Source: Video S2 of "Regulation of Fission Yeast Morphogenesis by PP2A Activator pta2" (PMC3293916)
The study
The authors delete pta2, which encodes a PTPA-type activator subunit of protein phosphatase 2A (PP2A), in the rod-shaped fission yeast Schizosaccharomyces pombe, and examine cell shape, growth and division. In wild type, a newborn cell is known to grow first at its old end (the end that existed before division) and later also at the new end made by division.

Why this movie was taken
To follow the growth pattern of living pta2Δ cells through division and afterwards; a companion movie shows wild type. Single panel, differential interference contrast (DIC), greyscale, no fluorescent marker. Cells were mounted on agar pads and kept at 30°C. One image every 10 min, 26 frames, total time 4 h 10 min. No clock or scale bar is visible in the two frames seen, and the caption gives no scale.

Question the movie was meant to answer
After a pta2Δ cell divides, at which end or ends does each daughter cell grow, and when?

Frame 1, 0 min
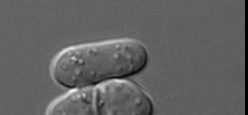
A fission yeast cell keeps its rod shape by inserting new membrane and wall only at its ends, where active Cdc42 directs actin cables, vesicle delivery and glucan synthases, while turgor pushes the softened wall outward. Microtubules carry landmark proteins such as Tea1 to the tips and so help choose which end grows. At division, a septum at the middle gives each daughter one old end and one new end; wild-type daughters extend the old end first and start the new end in G2. PP2A counteracts kinases that act on polarity and septation, so losing its Pta2 activator could alter which end is chosen or when, and the movie tests this.

The upper pta2Δ cell is still one undivided compartment, with no septum across it. Refractile granules, probably lipid droplets or other storage bodies, cluster toward both ends and leave a smoother middle, where the nucleus probably lies, though DIC cannot show whether mitosis has begun. The cell is only about two and a half times as long as wide, stubby for a cell nearing division, and its flank curves around its neighbour. That neighbour has already built a complete-looking septum between two swollen halves. A single frame cannot reveal which end is old or growing.

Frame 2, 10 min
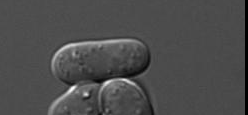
The neighbouring pair has begun to separate. Its straight septum has become a curved boundary, with the right daughter's new end rounding toward its sister and a notch opening where the two meet the upper cell. In wild-type fission yeast, glucanases such as Eng1 and Agn1 digest the primary septum and the surrounding old wall, and turgor then bulges the released wall into a rounded new end. That probably happens here too, so this pta2Δ cell can at least start separating. The rounding is reshaping of the septum wall, not yet evidence of polarized new-end growth.

The upper cell remains undivided, with no septum. It has tilted slightly, probably nudged by the neighbour's changing shape, and its length has changed by only about 2%, too little to assign growth to either end. Its granules have rearranged, but cytoplasmic movement and a small focus shift could both contribute.

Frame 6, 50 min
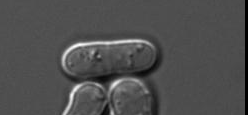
The upper pta2Δ cell has now probably begun cytokinesis. At 50 min a faint line crosses it almost exactly midway, where the flank dips slightly and the cytoplasm holds few granules. In fission yeast, an actomyosin ring marks this plane and guides glucan synthases such as Bgs1 as they build the septum inward. DIC cannot tell whether this septum is complete. The cell has not measurably lengthened over these 40 min, which fits the known pause in tip growth as actin and wall synthesis move to the middle. Its apparent slimming partly reflects focus.

In the neighbouring pair, the left daughter's new end rounded by 20 min, then the sisters hinged apart, opening a wedge between them while their tips stayed close. Wall digestion and turgor probably drive this. The left daughter now has a concave flank behind its rounded end; early new-end growth is possible, but rotation and release from the upper cell could look the same, and its old end is out of view.

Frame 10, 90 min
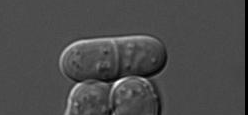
The upper pta2Δ cell has built its septum and is now probably two closed compartments. The faint midline of 50 min, now confirmed as a forming septum, became a paired line at 60 min and a distinct wall across the cell by 70 min. That wall is already slightly bowed toward the right daughter at 70 min, and most clearly at 90 min. In fission yeast, a septum can bend when sealed compartments differ in turgor, so the left compartment is probably pushing harder; uneven wall stiffness is an alternative. The bend shifts volume toward the left daughter without showing that either end grew.

Separation has not visibly started, since the outer wall remains smooth over the septum. Cell length rose only about 3-4% by 80 min; a further jump of roughly 6%, with widening, at 90 min coincides with a focus change, so neither old end can be called growing.

In the neighbouring pair, the left daughter's concave flank is less obvious at 90 min, leaving new-end growth unproven.

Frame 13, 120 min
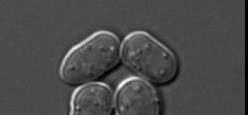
The upper pta2Δ cell has split into two separate daughters. The septum stayed intact and bowed through 100 min; by 110 min a deep notch had opened on the side away from the neighbours and the sisters had hinged, tipping their old ends toward the neighbouring pair. The wall around the septum therefore probably gave way first on that free side. By 120 min only a narrow contact remains.

Both new ends are now domed, including the right daughter's, which had been concave, so this daughter also has enough turgor to inflate its released wall. Each daughter measures roughly 25% longer than its compartment at 100 min, with much of the left daughter's gain already present at 110 min. Such a sudden gain at separation fits elastic rounding better than polarized growth, although early new-end extension could be hidden within it. Neither old end shows clear extension.

The neighbouring left daughter's concave flank is distinct again, so its fading at 90 min was probably a focus effect.

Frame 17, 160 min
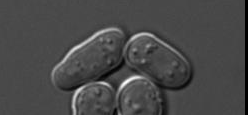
The upper pta2Δ daughters have resumed polarized growth, but not in the same pattern. By 160 min the left daughter is roughly a quarter longer and the right about 15% longer than at 120 min. This lengthening is spread across the interval, unlike the abrupt gain at separation, so it probably reflects wall synthesis and secretion focused at active Cdc42 sites.

The right daughter extends only its old end: measured from the shoulder of its new end, the old tip moves away while the new-end dome stays put. The left daughter extends both ends. Measured against its unchanging flank, its old tip and its new end each advance by about an eighth of the cell's starting length. The old tip is narrower than the body and leaves a shallow dent behind it, which suggests a growth zone smaller than the existing cell width; focus may exaggerate the taper. Some of the earliest new-end gain could still be wall rounding after separation.

Old-end growth can therefore start without Pta2, and at least one new end also extends soon after birth. In wild type, new ends begin growing on average about 75 min after the septum splits (PMC3475658). Neither daughter shows a septum.

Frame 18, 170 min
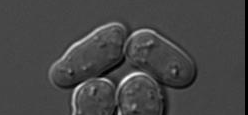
The upper daughters keep growing in the patterns set by 160 min. The right daughter lengthens by about 6-7% in 10 min, all of it at the old end, which moves farther from the sister contact while its new end keeps the same rounded dome. The left daughter gains about 7%, shared almost equally between its two ends: its narrower old tip advances beyond the shallow dent, and its new end moves away from the dent by the same amount. That dent persists despite a change of focus, which supports a real change in width left by a restricted growth zone, and makes it a usable wall mark.

The left daughter's new end is also becoming lopsided. Its free corner, away from its sister, leads, while the face toward the sister stays flat. Secretion there is probably biased to the side free of contact, although pressure from the sister could flatten the other side. This daughter is therefore probably bipolar about an hour after separation, while its sister is still monopolar.

The neighbours' rounded new ends and flank features move together, which fits drift or pushing from their hidden parts better than new-end growth.

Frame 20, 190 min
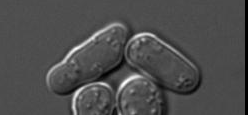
The two upper daughters still differ in how they build wall. The right daughter lengthens by roughly 6% in 20 min. Its old end moves away while its new end keeps the same smooth dome, so it still looks monopolar about 80 min after the sisters came apart. Wild-type new ends start on average about 75 min after the septum splits (PMC3475658), so this one is not clearly late yet, and the switch also depends on cell size and cycle phase, neither of which is known here.

The left daughter gains about 8-10%, again at both ends. Its old tip extends and the dent behind it deepens into a clear neck, as expected if secretion and wall synthesis stay confined to a narrow zone while the older flank remains fixed. Its new end moves away from that neck by a similar amount and its free corner becomes more pointed, so new-end growth continues there. The flank between the two ends keeps its shape, which argues against a roll of the cell as the explanation.

Granules gather toward both ends in each daughter, but neither has a septum.

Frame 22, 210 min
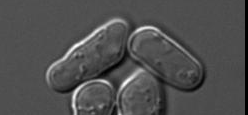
The clearest growth has shifted to the right-hand neighbour, whose new end has probably become polarized. By 200 min its broad dome had narrowed to a point facing the right daughter, and the point remains at 210 min after moving farther than the other neighbour's new end. Local secretion and wall synthesis would explain this, although squeezing against the right daughter could also shape the tip. If it is growth, it adds a second pta2Δ new end to the left daughter's; the hidden old end leaves its growth order unknown.

The upper daughters slow sharply and lengthen by only about 3-4% in 20 min, close to measurement error. The right daughter keeps its smooth new-end dome and has shifted bodily, perhaps pushed by that tip. The left daughter's neck has not deepened, and its old tip and new end each gain only about 1%, so both of its growth zones are slowing together. Granules have left both new ends, partly through focus, and neither daughter shows a septum.

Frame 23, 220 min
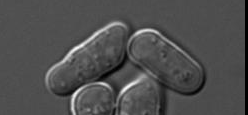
Tip growth has almost stopped in both upper daughters, and the left one has probably begun cytokinesis. A faint straight line crosses it near the middle at 220 min, running in from its free flank, as expected for an early septum. Its length has not measurably changed since 210 min and neither of its ends has advanced clearly, which fits the known move of actin and wall synthesis from the tips to the division site.

The right daughter lengthens by only about 1-2%, near measurement error. Its old end has moved slightly farther from its smooth new-end dome, so it still looks monopolar about 110 min after separation, later than the wild-type average for starting new-end growth. It shows no septum, so its slowing cannot yet be tied to division. Granules are scattered through the left daughter's middle but still gather near the right daughter's old end.

The right-hand neighbour's pointed new end has advanced along the right daughter's flank relative to its own sister. This supports continued polarized new-end growth there, though that cell also leans as the tip moves, and contact with the right daughter may be steering it.

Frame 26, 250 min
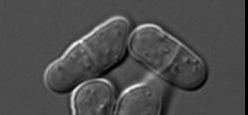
Both upper daughters have stopped most tip growth and entered cytokinesis, the left after extending both ends and the right after extending only its old end. By 230 min a septum crosses each cell, about 2 h after the sisters separated, while they have lengthened only about 1-4% since 220 min. The recent slowing therefore probably reflects the usual redirection of actin and wall synthesis to the middle, with the left daughter slightly ahead.

The right daughter reaches septation with its new-end dome unchanged, strong evidence that it stayed monopolar this cycle. Wild type normally starts new-end growth in G2, so Pta2 may support that switch without being strictly needed for it, since the left daughter's new end did grow.

Both septa meet the side walls close to the cell middle. The right septum starts nearly straight at 230 min, then bows toward the old end by 250 min, which makes its new-end compartment the larger; higher turgor there or uneven septum stiffness could cause this. Neither septated daughter has visibly begun separating.

The right-hand neighbour's pointed new end reaches the right daughter's flank and by 240-250 min seems to pass above or below it, in keeping with continued growth or sliding.

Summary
Fission yeast lengthens where active Cdc42 focuses secretion and wall synthesis at its ends, and redirects both to the middle for division. The upper pta2Δ cell was short and undivided at 0 min. It showed a faint midline at 50 min and a distinct septum by 70 min, which bowed toward the right daughter, most clearly at 90 min. The sisters hinged apart at 110 min and their new ends rounded by 120 min, a sudden gain that probably reflects turgor inflating released wall. From 120 to 190 min each daughter grew gradually: the right one only at its old end, the left one at both ends, with a narrower old tip beyond a lasting neck. Lengthening slowed from about 200 min. A faint line crossed the left daughter at 220 min and both had septa by 230 min, fitting the known redirection of growth machinery to the middle. Neither septated daughter had visibly begun separating by 250 min. The neighbouring pair also separated, but its old ends stayed out of view.

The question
Both daughters grow at the old end, beginning between 120 and 160 min, within about 50 min of separation. The right daughter's new end does not advance relative to its own shoulder from 120 min until septation at 230-250 min, so it is monopolar for the whole cycle. The left daughter is bipolar: measured against its fixed flank, old and new ends advance by similar amounts from 120 to 250 min, and 10 min frames do not show which began first. The right-hand neighbour's new end becomes pointed at 200 min and keeps advancing, which is probably growth but could include leaning and contact deformation. New-end growth is therefore possible without Pta2 but did not occur in one of the two daughters, against a wild-type norm of starting about 75 min after the septum splits (PMC3475658). One followed division cannot establish how often this happens.

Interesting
1. One sister grows at both ends while the other stays monopolar (120-250 min). Losing Pta2 may make the new-end switch unreliable rather than impossible. In fic1Δ cells too, the commonest defect is one sister starting its new end and the other not (PMC3475658). The difference is fairly certain here, its link to Pta2 unproven. Test: trace calcofluor scars through many divisions with an actin-patch marker, against wild type.

2. Septa bow in the mother (70-100 min) and the right daughter (240-250 min), whereas wild-type septa in the companion movie look straight. Both bowed septa meet the side walls near the middle, so the uneven compartments come from bending, not misplacement. Sister compartments may differ in turgor, or septum stiffness may be uneven. The bending is clear, its cause only probable. Test: laser-puncture one compartment and watch the septum relax; count bowed septa in both strains.

3. The left daughter's old tip is narrower than the older flank (160-250 min). Its Cdc42 zone may be too small, or a birth scar may make the dent. I am confident of the neck, unsure of its origin. Test: image a CRIB reporter for active Cdc42 with calcofluor-stained scars.

